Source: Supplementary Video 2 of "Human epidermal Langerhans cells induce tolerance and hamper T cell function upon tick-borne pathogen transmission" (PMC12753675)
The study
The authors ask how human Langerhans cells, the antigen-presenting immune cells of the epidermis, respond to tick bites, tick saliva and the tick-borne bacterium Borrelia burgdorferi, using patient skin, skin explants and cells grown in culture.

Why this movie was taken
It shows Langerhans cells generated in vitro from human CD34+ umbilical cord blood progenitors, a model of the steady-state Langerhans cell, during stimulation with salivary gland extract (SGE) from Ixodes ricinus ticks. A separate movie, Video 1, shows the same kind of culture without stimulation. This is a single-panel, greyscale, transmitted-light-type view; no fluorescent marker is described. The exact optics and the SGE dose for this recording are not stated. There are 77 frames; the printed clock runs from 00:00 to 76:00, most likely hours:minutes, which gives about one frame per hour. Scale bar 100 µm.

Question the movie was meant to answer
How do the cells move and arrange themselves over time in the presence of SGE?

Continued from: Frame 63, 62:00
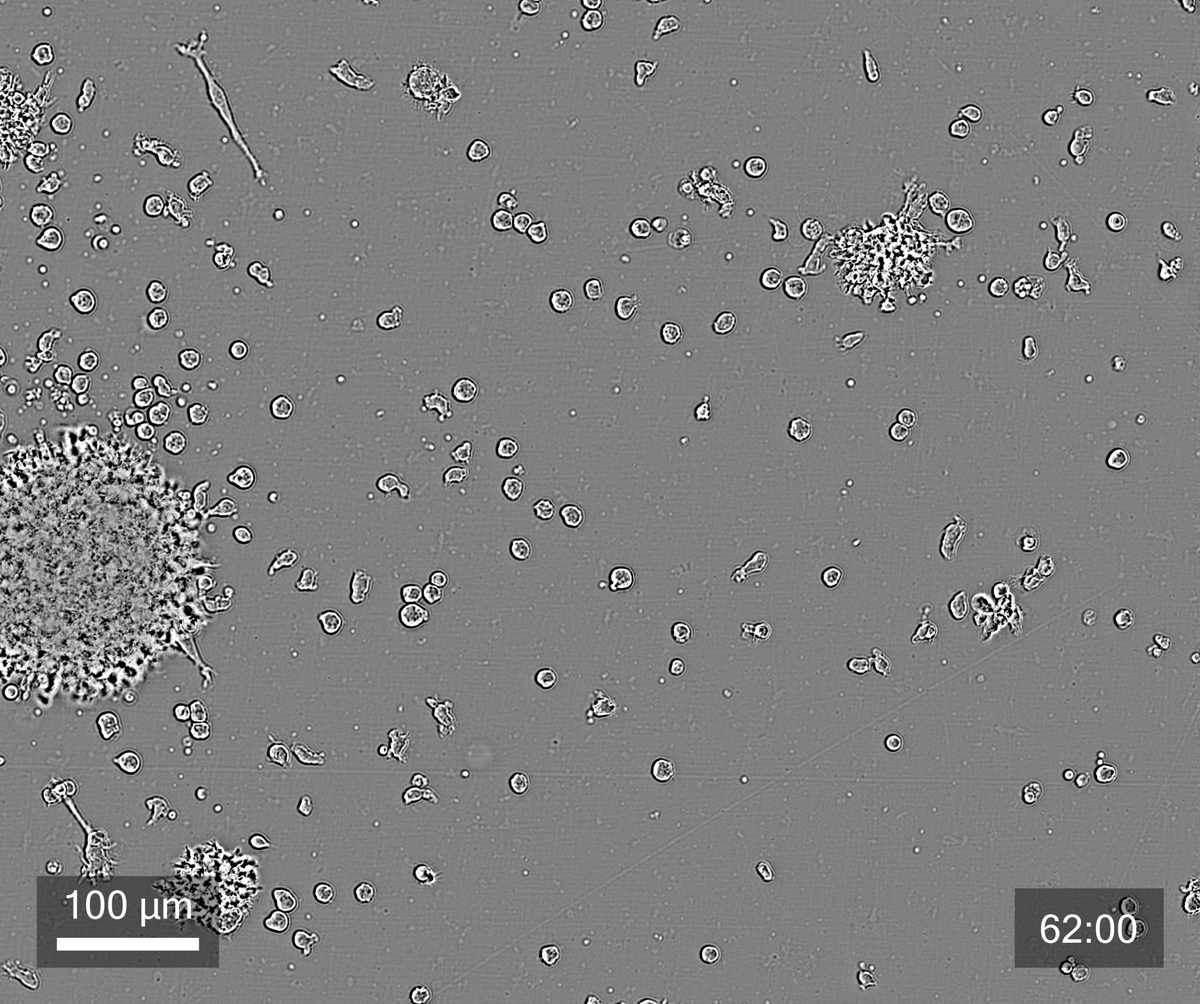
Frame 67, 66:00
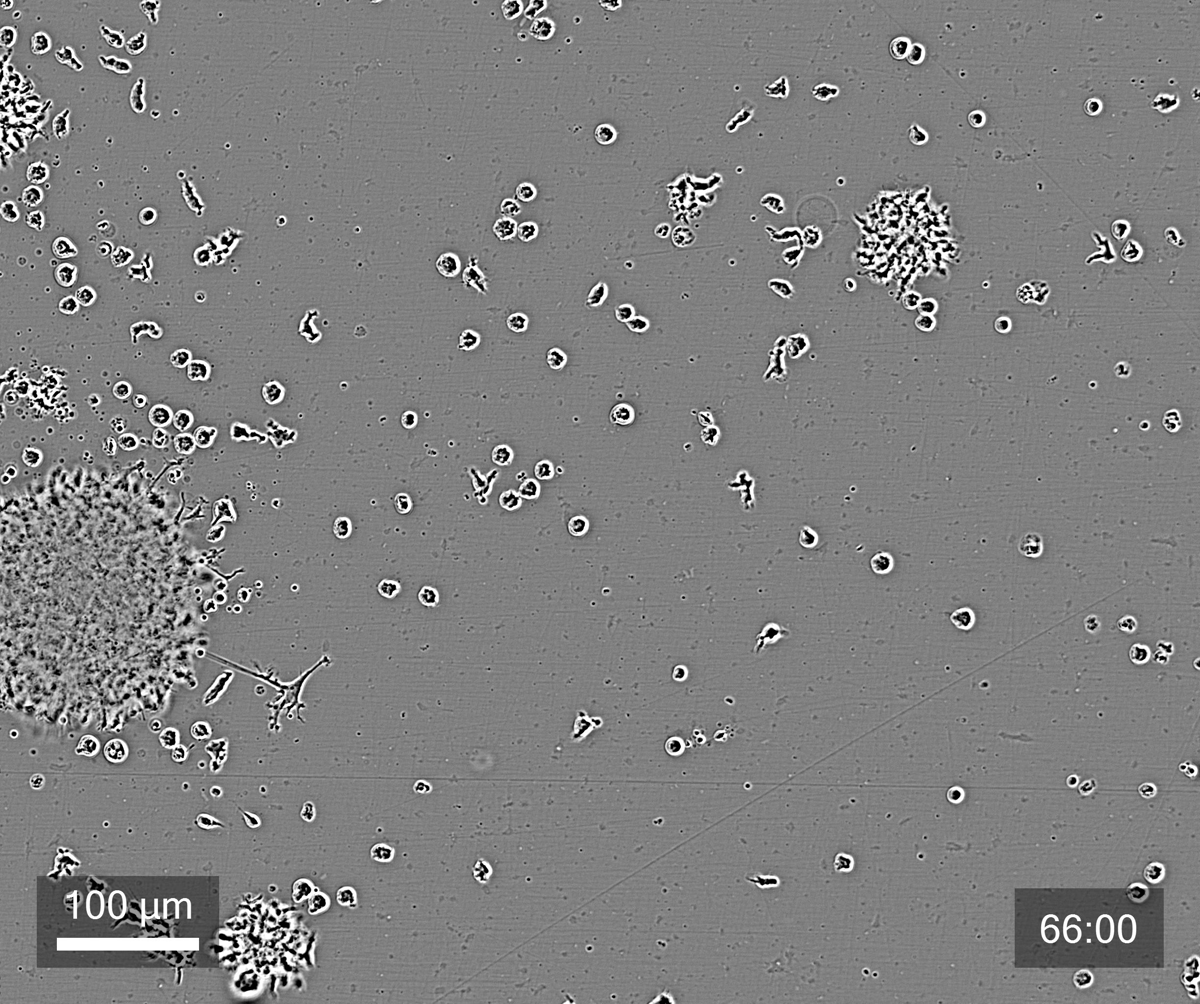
A cell at the large aggregate's rim is pulling outward while still attached, which shows adhesion to the plastic competing with cohesion in the mass. The roughly 40 µm process of 62:00 spreads into a fan at 63:00, then thins behind into a stalk with branched ends, reaching about 85 µm by 66:00. Actin-driven protrusion and substrate grip probably advance the cell while its rear stays bound to the aggregate. It resembles a dendritic shape, but maturation or another myeloid type cannot be told apart. The aggregate itself shifts about 20 µm, its height still near 190 µm. Small round bodies beside its rim at 65:00 suggest that one cell fragmented.

The far-side group withdraws its arms into a compact, roughly 70 µm body, and the lower group moves about 55 µm intact. Weaker assemblies fail: the upper group is unrecognisable by 65:00, dispersed or moved. The bipolar cell is no longer identifiable by 63:00, so that shape may have been brief.

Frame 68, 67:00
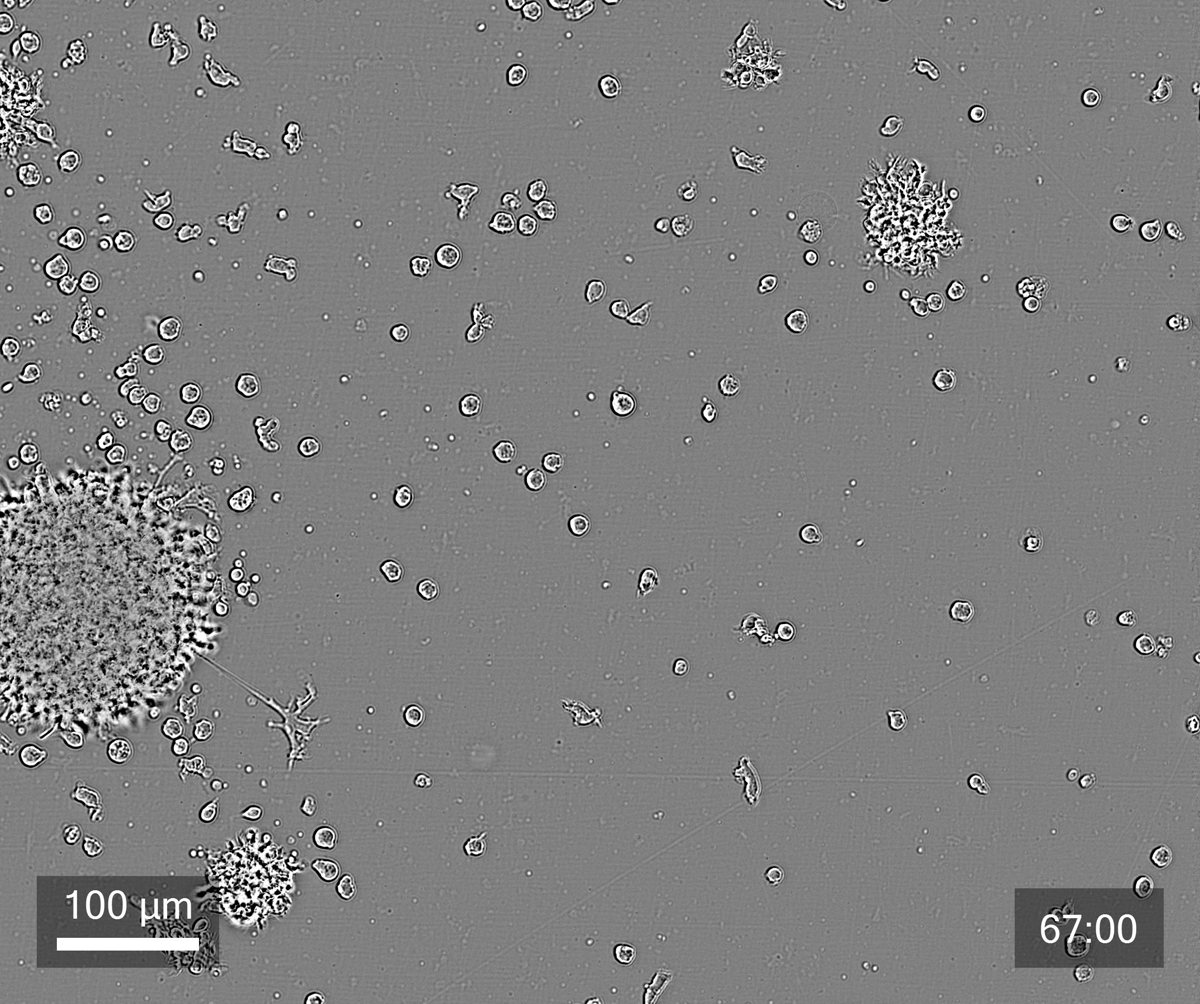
The tethered cell is still advancing while its rear stays bound to the large aggregate, so neither adhesion has yet given way. In an hour its branched front shifts by roughly 20–25 µm, it puts out several arms, and its total reach grows from about 85 to 100 µm. The stalk behind is longer and thinner, as expected if substrate grip and actin protrusion pull against a persistent cell–cell bond. Another cell at the upper rim now lies flat and fan-like, so outward spreading is not confined to one cell. The aggregate keeps its size, and the small bodies beside it persist, consistent with remnants of a dead cell.

The lower group crawls about 40 µm intact, while the far-side group barely moves and extends spikes on one side. A small group nearby probably travelled about 100 µm, though dispersal and reassembly cannot be excluded. The paler cell interiors reflect refocusing.

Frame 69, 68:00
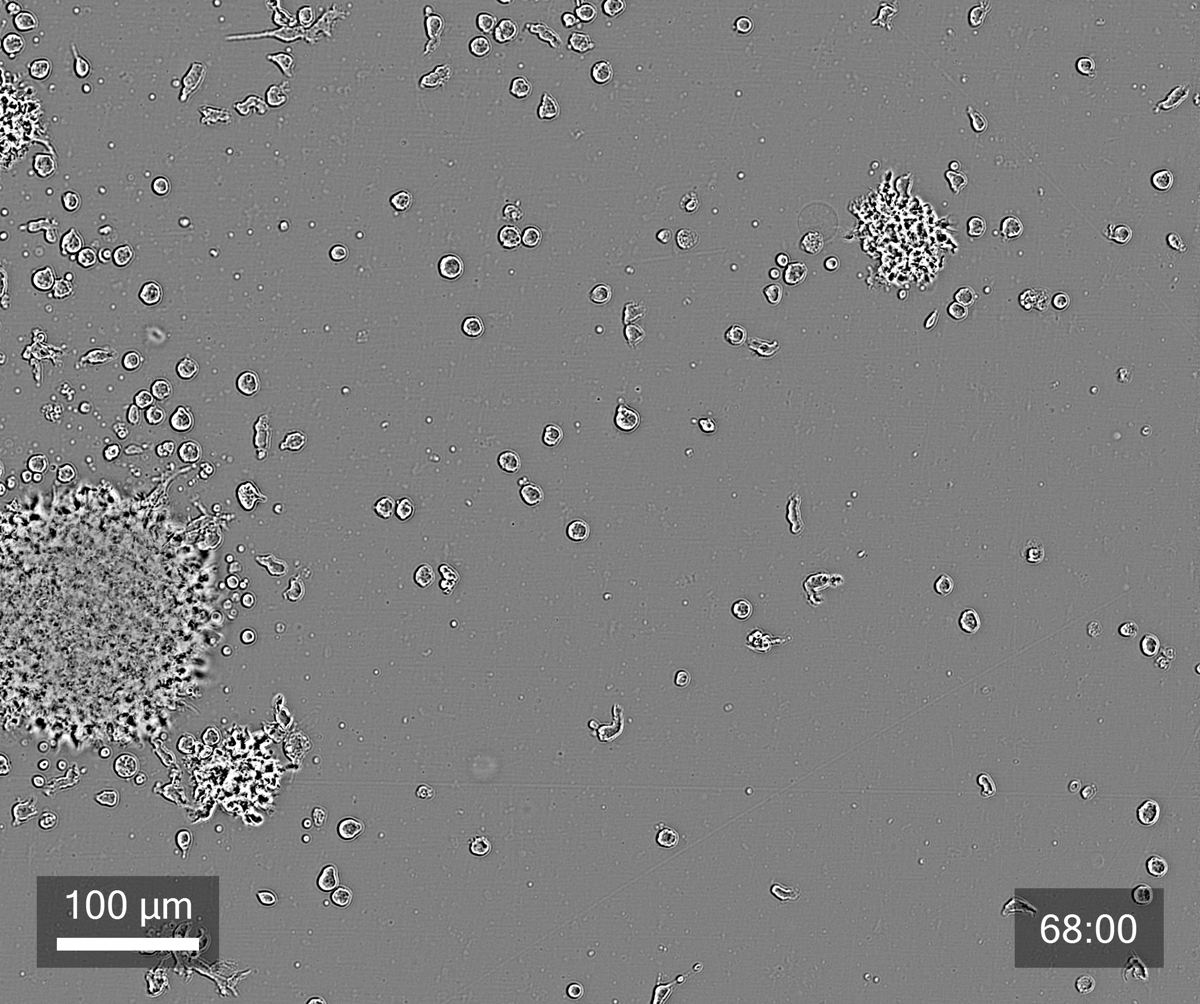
The tether between the large aggregate and its outstretched cell has ended within an hour. The stalk and branched front are both gone, and the lower group, after crawling about 80–85 µm, now lies close to where that cell was. The rear bond may have failed, the cell may have retracted into the aggregate, or the group may have taken it up. Two irregular cells at the group's outer edge are candidates, but hourly frames cannot decide.

The group stays about 65–70 µm wide despite its speed, so its internal adhesion withstands collective crawling. It now touches round cells from the aggregate's collar, and elongated cells bridge the remaining gap. This could precede fusion, but the two masses remain separate.

Outward spreading continues at the aggregate's upper rim, where cells extend thin processes, while its size holds. The far-side group stays cohesive, but the small group beyond it is no longer recognisable.

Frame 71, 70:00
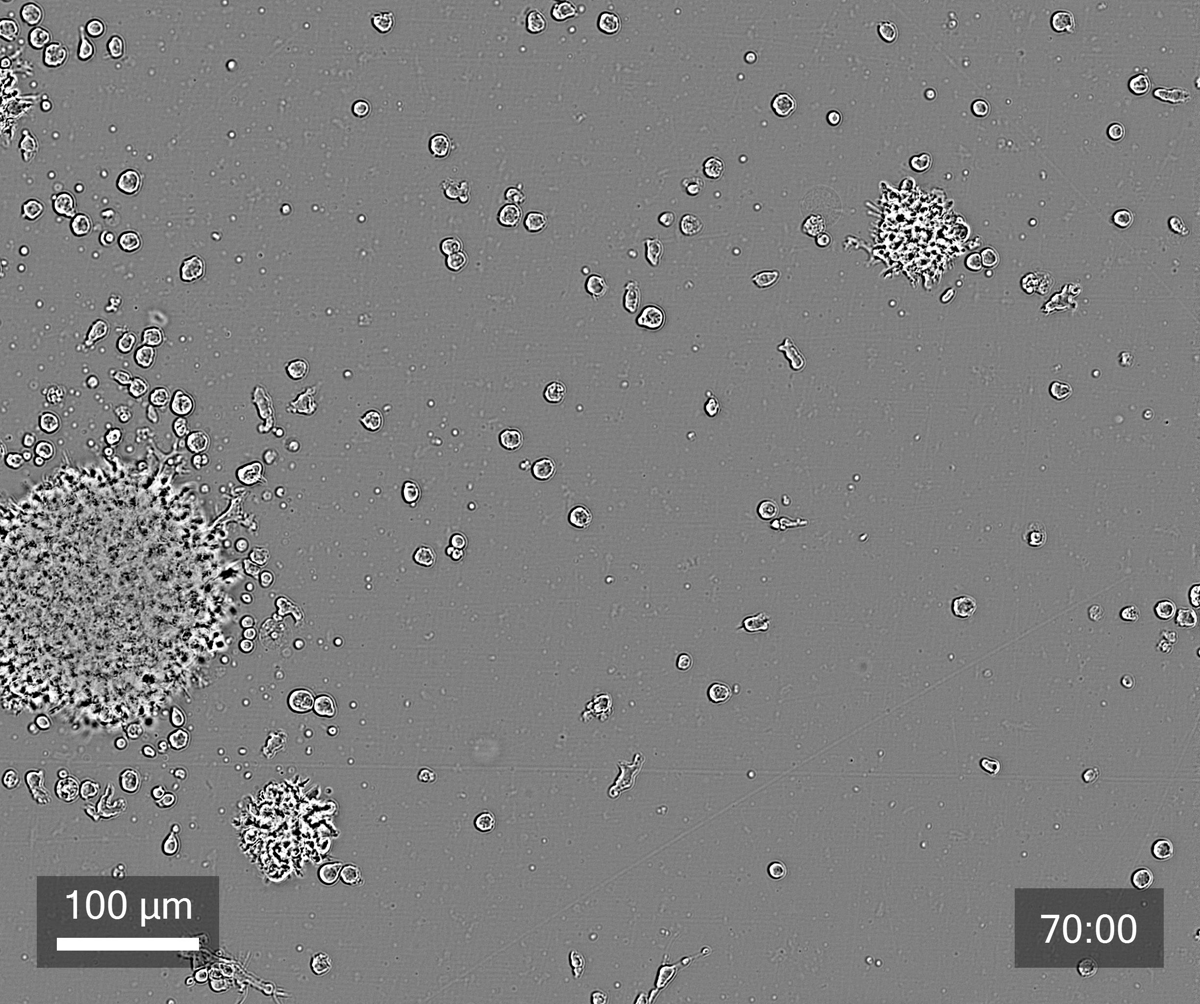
The lower group has separated from the large aggregate instead of fusing, so the contact I flagged at 68:00 as a possible prelude to fusion was transient. The elongated bridging cells are no longer in place by 69:00 as the group tightens and its outline smooths, moving only about 15 µm. It then crawls roughly 50 µm farther away in the next hour and turns spiky again, about 75 µm wide. Its internal adhesion probably outlasted the few weak bonds across the gap, while rim cells pulling on the plastic moved it as a unit. By contrast, the masses that probably merged near 35:00 had joined along a broad lobe.

Another cell at the aggregate's upper outer rim pulls outward: the flat fan becomes a branched arm about 40 µm long, still attached, so outward spreading recurs there. The aggregate's free edge advances about 10–15 µm at unchanged height, which suggests no net recruitment. The far-side group stays spiky and cohesive, and most other cells remain single.

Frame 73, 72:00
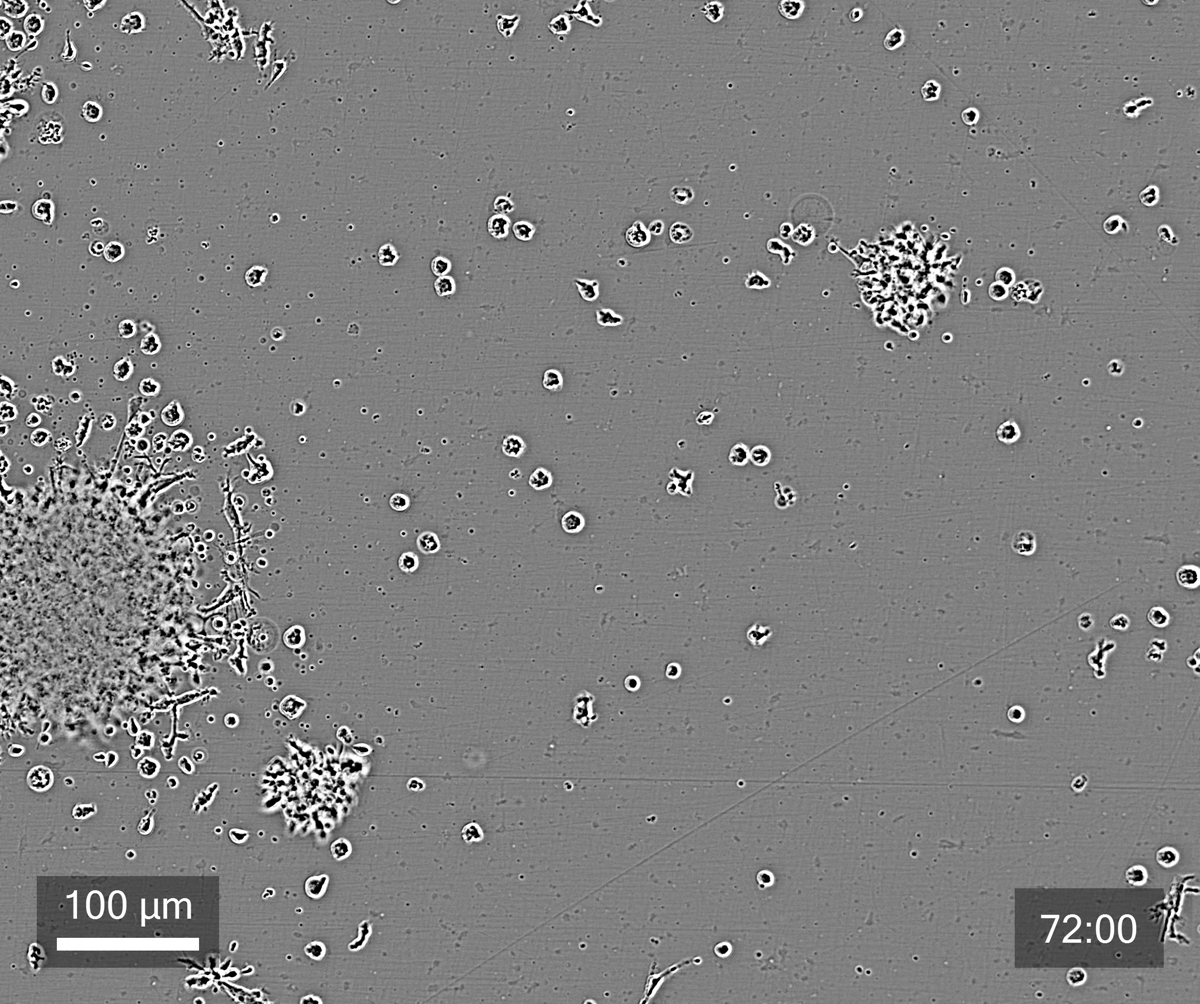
Outward spreading now extends along most of the large aggregate's visible rim. The branched arm of 70:00 has largely separated by 71:00. An hour later, one or more stretched cells form a slender strand about 100 µm long beside the outer rim, with branches reaching back toward it. A forked cell about 50 µm wide has also appeared at the lower rim, and thin, straight processes radiate from the upper rim. These cells probably grip the plastic firmly enough to strain or break their bonds to the mass, though refocusing nearer the plastic makes them easier to see. Maturation remains unproven. The aggregate's height is unchanged and its free edge lies 15–20 µm farther back, so it may have shifted or drawn inward, although blur leaves this uncertain.

The lower group is not simply leaving, as 70:00 suggested: it crawls about 45 µm around the aggregate at similar distance, staying intact. The far-side group moves 25–30 µm with fewer spikes. Most other cells remain single.

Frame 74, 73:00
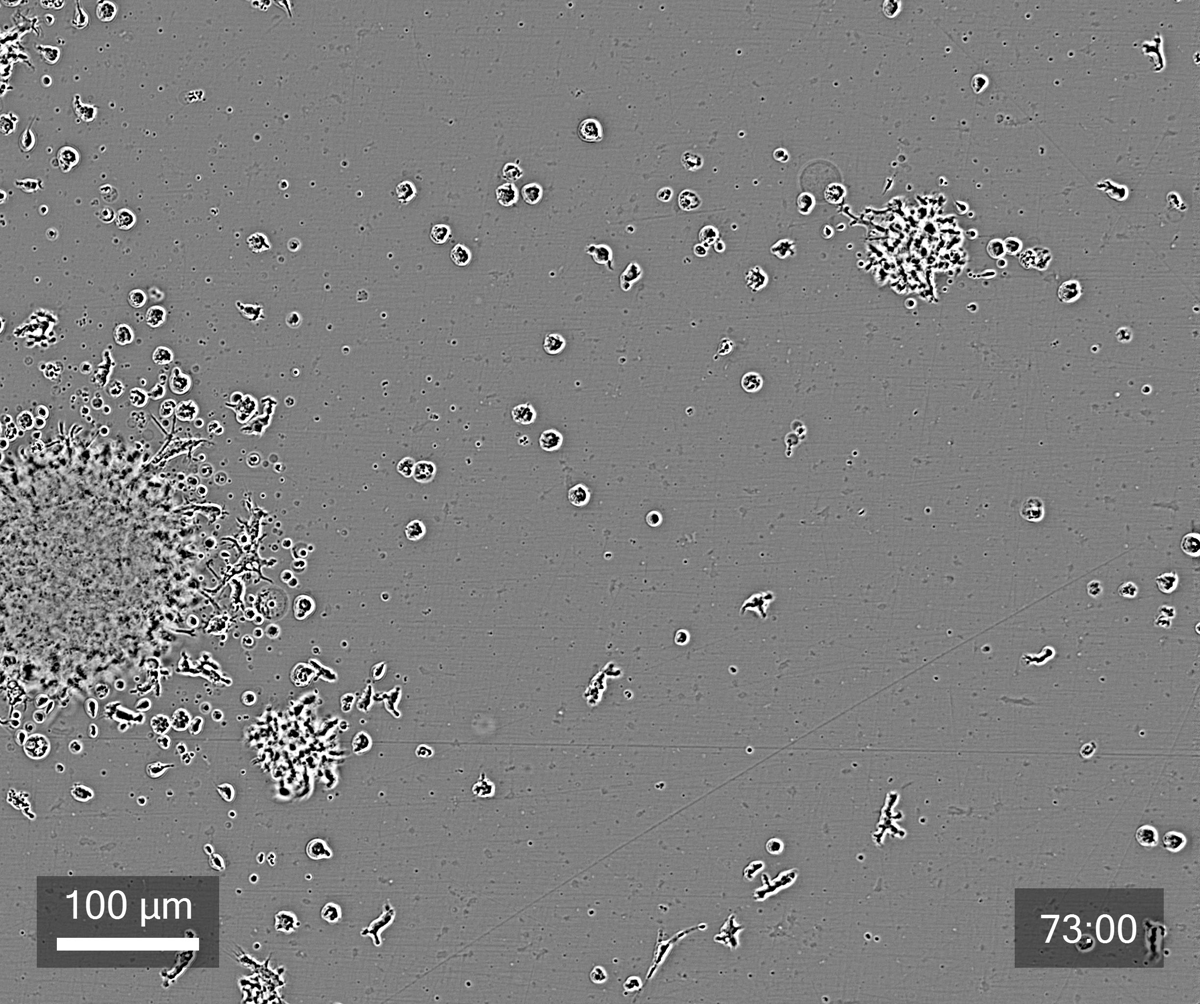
Cells at the large aggregate's rim keep pulling outward, but their stretched shapes are remodelled within an hour. After correcting for a field shift of about 25 µm, shown by the stationary dead cells, the slender strand has shortened to roughly 80 µm and broadened into a network with many short arms. Its cells probably released some grip points and contracted while extending new protrusions. The forked shape at the lower rim is lost: a thicker, elongated form lies at its place, apparently detached, so its bond to the mass may have failed. Other branched arms still project from the upper rim, yet the aggregate itself neither moves nor grows.

The lower group, about 70 µm wide, turns back some 20 µm toward the aggregate without joining it, so its course is exploratory rather than steadily away. The far-side group stays put and intact. Several elongated or branched single cells now occupy previously open plastic in the lower mid-field, probably having crawled in; their shapes alone cannot establish maturation.

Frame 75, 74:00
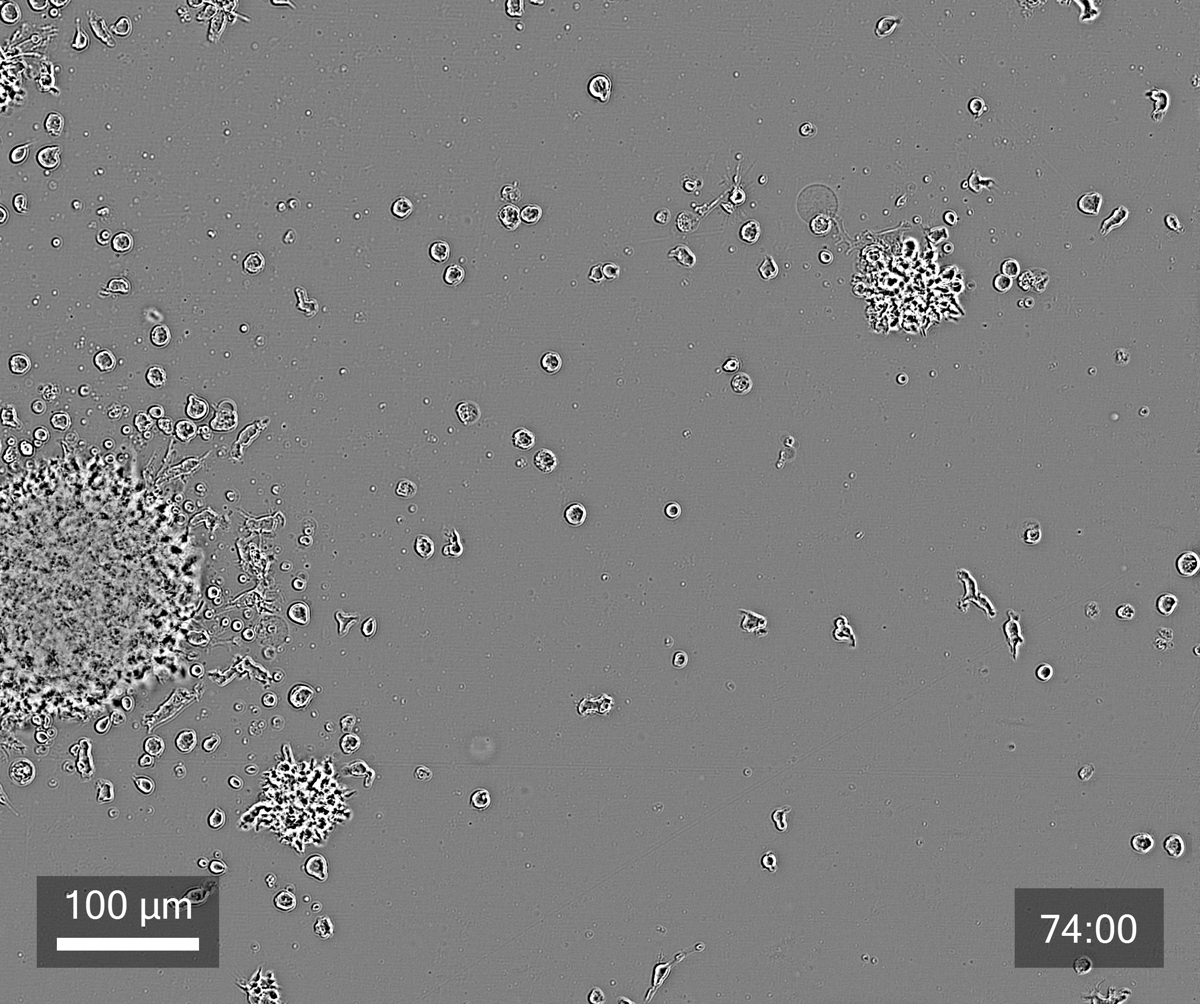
Cells pulled out from the large aggregate now lie on the plastic as separate, flattened cells. The network beside the outer rim has resolved into about three spread cells in a loose column, so the strand was probably several cells linked end to end whose bonds have loosened, although refocusing nearer the plastic helps separate them. The detached lower cell has moved about 25–30 µm outward and bent, and a flat cell about 45 µm long lies beside it, possibly the branched cell from that rim. Substrate grip is probably winning over cell–cell adhesion at this edge, yet the aggregate keeps its place and size once a field shift of about 15 µm is removed.

The lower group reverses again, crawling some 20 µm away and becoming spikier, which supports an exploratory course. The far-side group moves only about 10 µm, while a cell nearby stretches thin processes over roughly 60 µm. Most elongated cells in the lower mid-field have moved on or shortened, so that gathering was brief.

